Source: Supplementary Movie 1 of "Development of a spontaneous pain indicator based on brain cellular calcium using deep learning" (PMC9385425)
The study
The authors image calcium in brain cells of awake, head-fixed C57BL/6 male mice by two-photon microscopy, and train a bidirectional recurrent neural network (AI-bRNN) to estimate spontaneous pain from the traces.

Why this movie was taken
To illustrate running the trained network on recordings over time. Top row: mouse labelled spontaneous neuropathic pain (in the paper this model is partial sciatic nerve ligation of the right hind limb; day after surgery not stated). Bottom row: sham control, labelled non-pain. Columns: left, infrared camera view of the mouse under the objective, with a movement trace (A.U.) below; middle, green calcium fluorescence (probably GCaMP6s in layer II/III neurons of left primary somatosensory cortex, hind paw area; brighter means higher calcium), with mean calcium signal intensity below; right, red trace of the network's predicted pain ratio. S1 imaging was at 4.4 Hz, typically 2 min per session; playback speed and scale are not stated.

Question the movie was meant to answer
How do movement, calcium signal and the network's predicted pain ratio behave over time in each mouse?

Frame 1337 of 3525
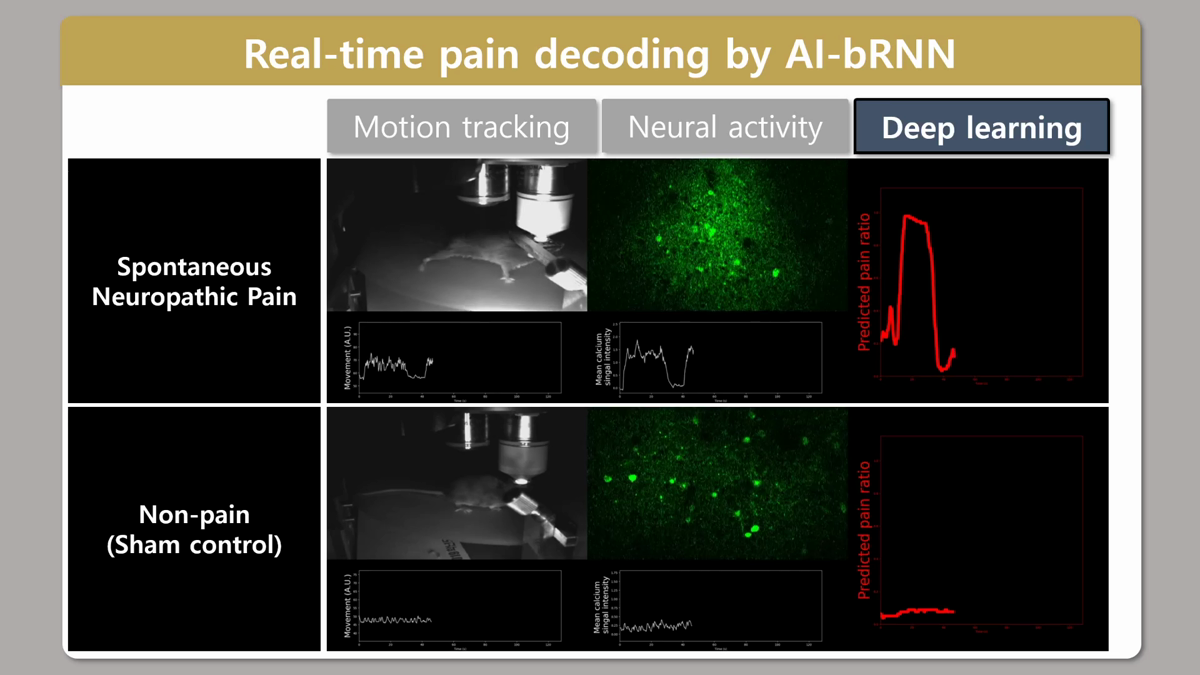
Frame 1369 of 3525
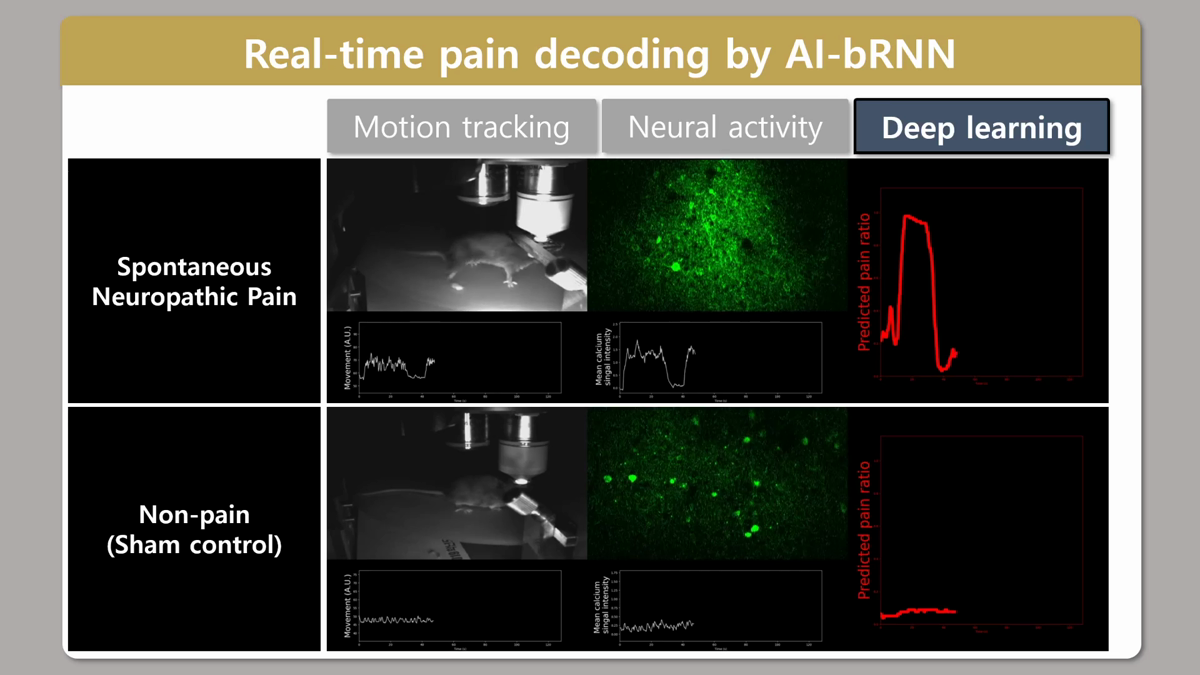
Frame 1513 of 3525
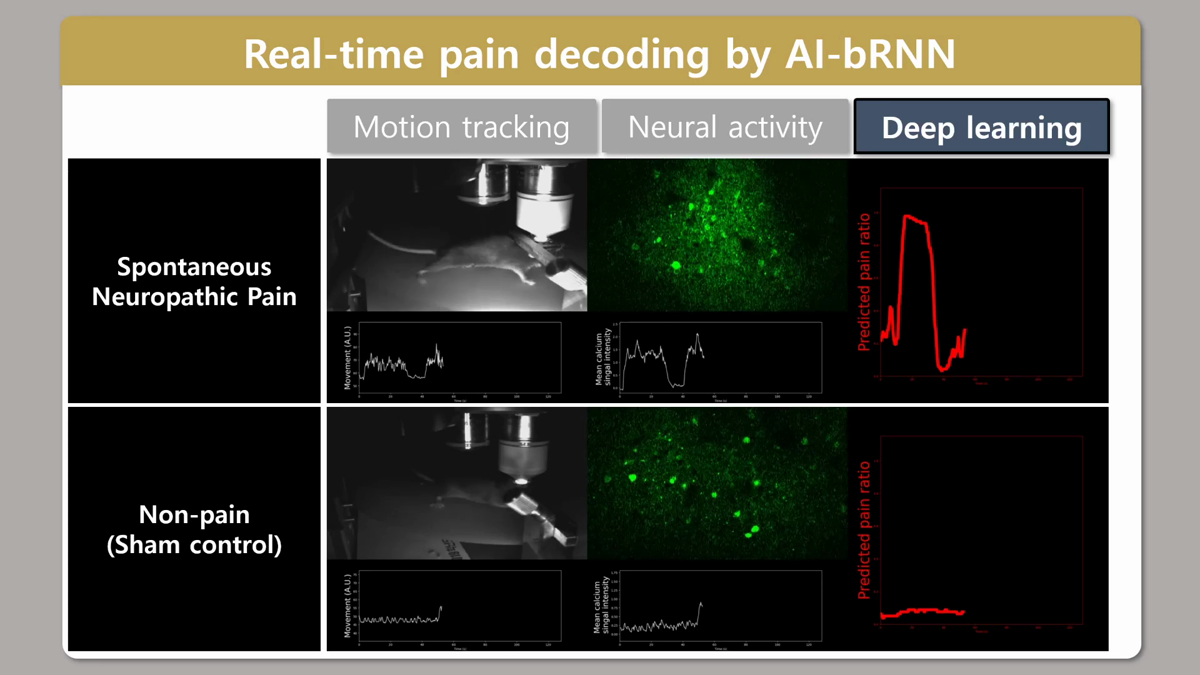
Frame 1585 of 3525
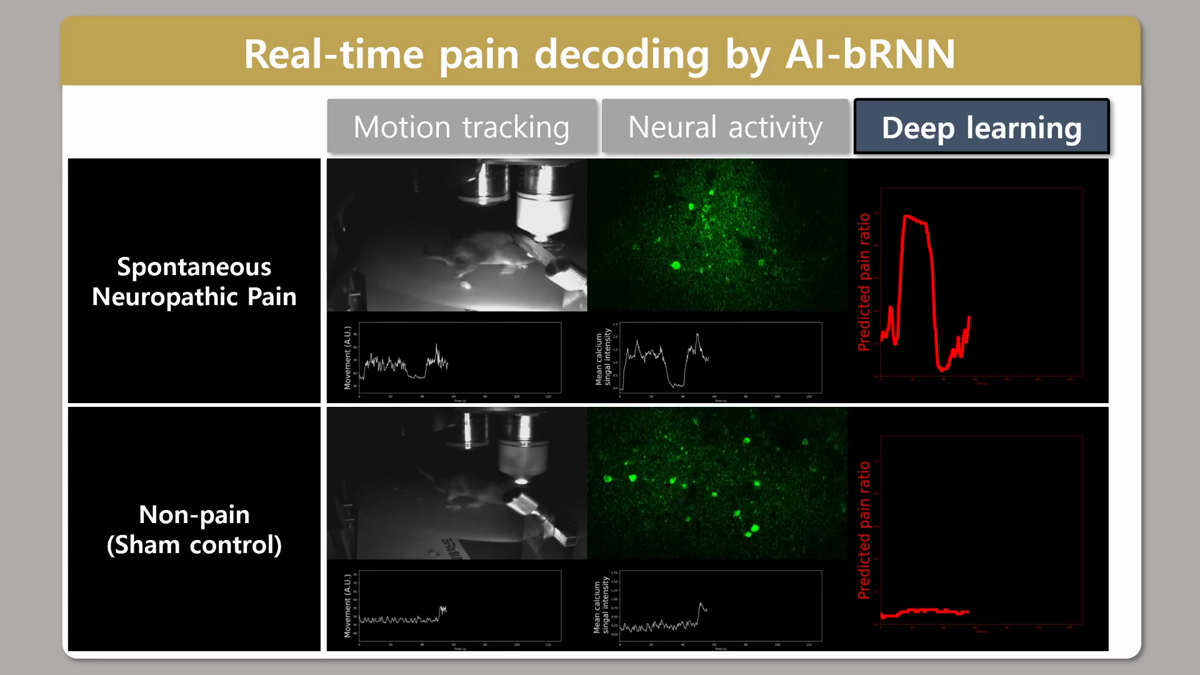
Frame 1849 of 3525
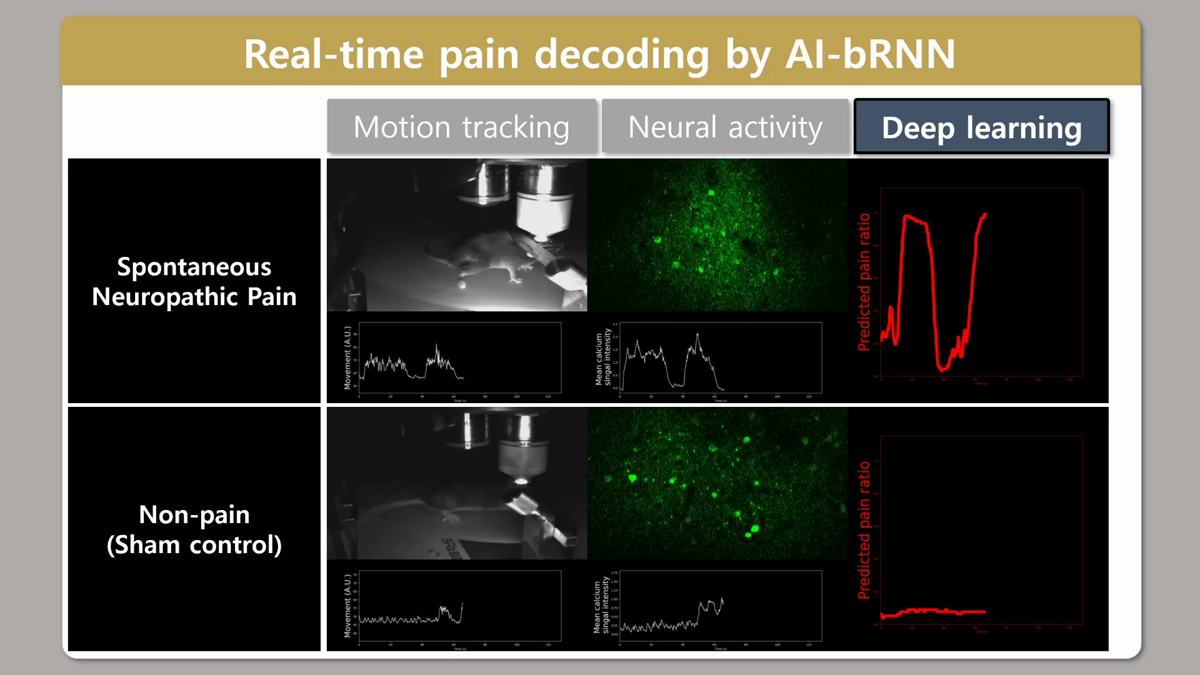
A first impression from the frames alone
The same ordered turnover of visible cells appears to recur in two successive active episodes. In the second episode the lower soma is bright at 1337. By 1369 it is gone and the opposite-edge soma is prominent. By 1402 a pair of cells beside the vessel stands out. In the third episode a very similar order appears: lower soma at 1897-1903, opposite-edge soma at 1961, the same pair at 2003. The notes explained the first turnover as a depth shift, but did not remark that it repeats. Inference: either the body pulls the brain through the same depth path each time it stretches, or a fixed ensemble sequence is replayed at episode onset. A repeated clip in the assembled video is a third option. The spacing between matched frames is not constant (about 566, 592 and 601 frames), which argues weakly against a simple loop. If it is a motion path, the network could be reading posture through cell visibility.

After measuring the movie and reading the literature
Focus jumps mimic a replayed cell sequence
In this one nerve-injured mouse, the cells that seem to take turns in two bursts of activity are largely explained by brief apparent jumps in focus on top of real calcium rises, and the first two steps do not come in the same order in both bursts.

What could not be tested comes first: the file has no z-stack or static label, so depth is inferred, and my tests of a link to body movement did not succeed. Everything concerns one injured and one sham mouse.

The injured mouse has two long bright S1 episodes, about frames 1330-1530 and 1840-2250. The first reader saw lower soma, opposite-edge soma, then a pair, in both. At nearly full imaging rate that order holds in one of two. In the earlier episode the lower soma flashes at 1339, the opposite soma dominates from 1351 and the pair appears at 1375-1399. In the later one the opposite soma is already bright at 1855, before the lower soma at 1885. Only the pair's late arrival repeats. The stills made the order look tighter than it is.

The abrupt swaps have a plainer source. One soma near the upper vessel vanishes for a sampled frame or two and returns, on 22 frames. At those frames 24 of the 71 other cells or puncta change too, 10 up and 14 down, where 0.7 would be expected by chance; the lower soma is among the risers. The exchange is present in quiet stretches alone (14 of 71) and in active ones (14 of 71). The other 47 showed no significant change. GCaMP6s should not fall and recover so fast, and lateral registration is stable, so I infer brief shifts of the imaged depth. Sudden dropouts, leaving that soma out, occur in 18 of 71 ROIs, against 1 of 76 in sham; the injured field is noisier, so the contrast is overstated. Real calcium adds to this: the opposite soma switches on near 1340 and fades over the rest of the recording, and the upper-vessel cell's late rise does not follow the jumps.

It is not a loop. Body motion is not higher at the dropouts (p=0.58); a broader score gives p=0.061, and posture did not predict the state, by a decoder without a working control. The idea that the network reads posture this way is not supported: its output is minimal at 1339-1411 and maximal at 1897-2005, though its time window is unknown.

A residue remains: with jump frames removed, 29 ROIs share part of their recruitment order (rho 0.62). It falls to 0.20 at a later criterion, and episode 1 against 2 gives 0.11.

The passages read mention Turboreg correction but neither depth nor cell order; Figs 1-2 and Supp Figs 5-6 do not plot it. Axial shifts in behaving mice are well documented (PMC7318612). This is a caution about one movie, not a new biological finding.

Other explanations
1) Replayed ensemble order at episode onset, about 10%. For: with jump frames removed, onset order of 29 ROIs is shared by episodes 2 and 3 (rho 0.62; 0.78 in 17 ROIs with little jump loading; partial 0.52 given baseline, rise and position); neuropil points give -0.25, only 21 usable. Episode 1 against 3 gives 0.82 (14 ROIs). Against: falls to 0.20 at a 70% criterion; episode 1 against 2 is 0.11 (16) and 1 against 3 is -0.02 at 70%; the R-L order reverses; without jump removal the 35-ROI order gives 0.21, p=0.23. Slow depth drift not excluded. n=1 mouse.
2) The body pulls the brain through the same depth PATH at each stretch, about 10%. For: the same alternative state recurs. Against: it is toggled in quiet periods too (14 of 22 trigger frames); frame-to-frame motion at X dropouts is no higher than elsewhere (1.42 against 1.53, p=0.58); with the broader five-cell score it is 1.91 against 1.49, p=0.061; matched frames show different postures by eye; posture decoding r=-0.10. Limit: my movement measure is crude; its positive control, camera motion against mean fluorescence, is only 0.24, p=0.085.
3) Loop or splice, <1%: no repeated frames.
4) Network reads posture through cell visibility: not supported. Output is near minimum at 1339-1411 (tip y 354-341; trace spans 213-370) and near maximum at 1897-2005 (214-216), a check. Not a refutation: network window and lag are unknown.
5) Lateral motion or saturation: <=0.2 px and <=0.18% of pixels.

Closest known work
Nearest: PMC7318612 (opened, passages): axial shifts of several microns in behaving mice make ROIs go in and out of focus; usually left uncorrected for somata. Same artefact class; there z is measured and corrected for V1 synapses, here it is inferred for S1 somata. What is left as new: only that this published demonstration movie contains such jumps.
PMC10942541 (opened, passages): wheel running gives scaling, shearing and positive Z-shift of meninges. Differs: tissue, and a movement link I could not show.
PMC6565743 (opened, passages): running raises L2/3 S1 activity for seconds; resembles the episodes, no cell order in those passages.
PMC10915002 (opened, passages): same group's follow-up, again Turboreg and CNMF-E; no depth check in those passages.
PMC9974100 (opened, passages): synchronised S1 activity in spontaneous pain; no repeated cell order in those passages.
PMC4697467, PMC2265465 (not opened, search openings): repeating spontaneous cortical patterns, the class the replay rival would join.

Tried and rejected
Loop search over frame pairs: none. Posture decoding of the jump state: r=-0.10, and the same decoder failed on mean fluorescence (about 0), so it had no working positive control. Motion at X dropouts: p=0.58, against p=0.061 for the five-cell score. PC1 of fast ROI signals against camera motion: rho 0.11, p=0.013 without autocorrelation correction, so not counted; PC1 holds only 7.9% of fast variance, and 5.3% in sham. R and topA fast correlation 0.03, so topA's late rise is not explained by the jumps. Ep2-to-ep3 frame matching was monotone (rho 0.85), but 1351-1393 match at only 0.16-0.31 and many match episode 1 better. Reversed order at offset, as on a there-and-back path: onset-offset 0.13 and -0.02; offset-offset 0.52, which fits either rival. One script failed on syntax, rerun as a check.

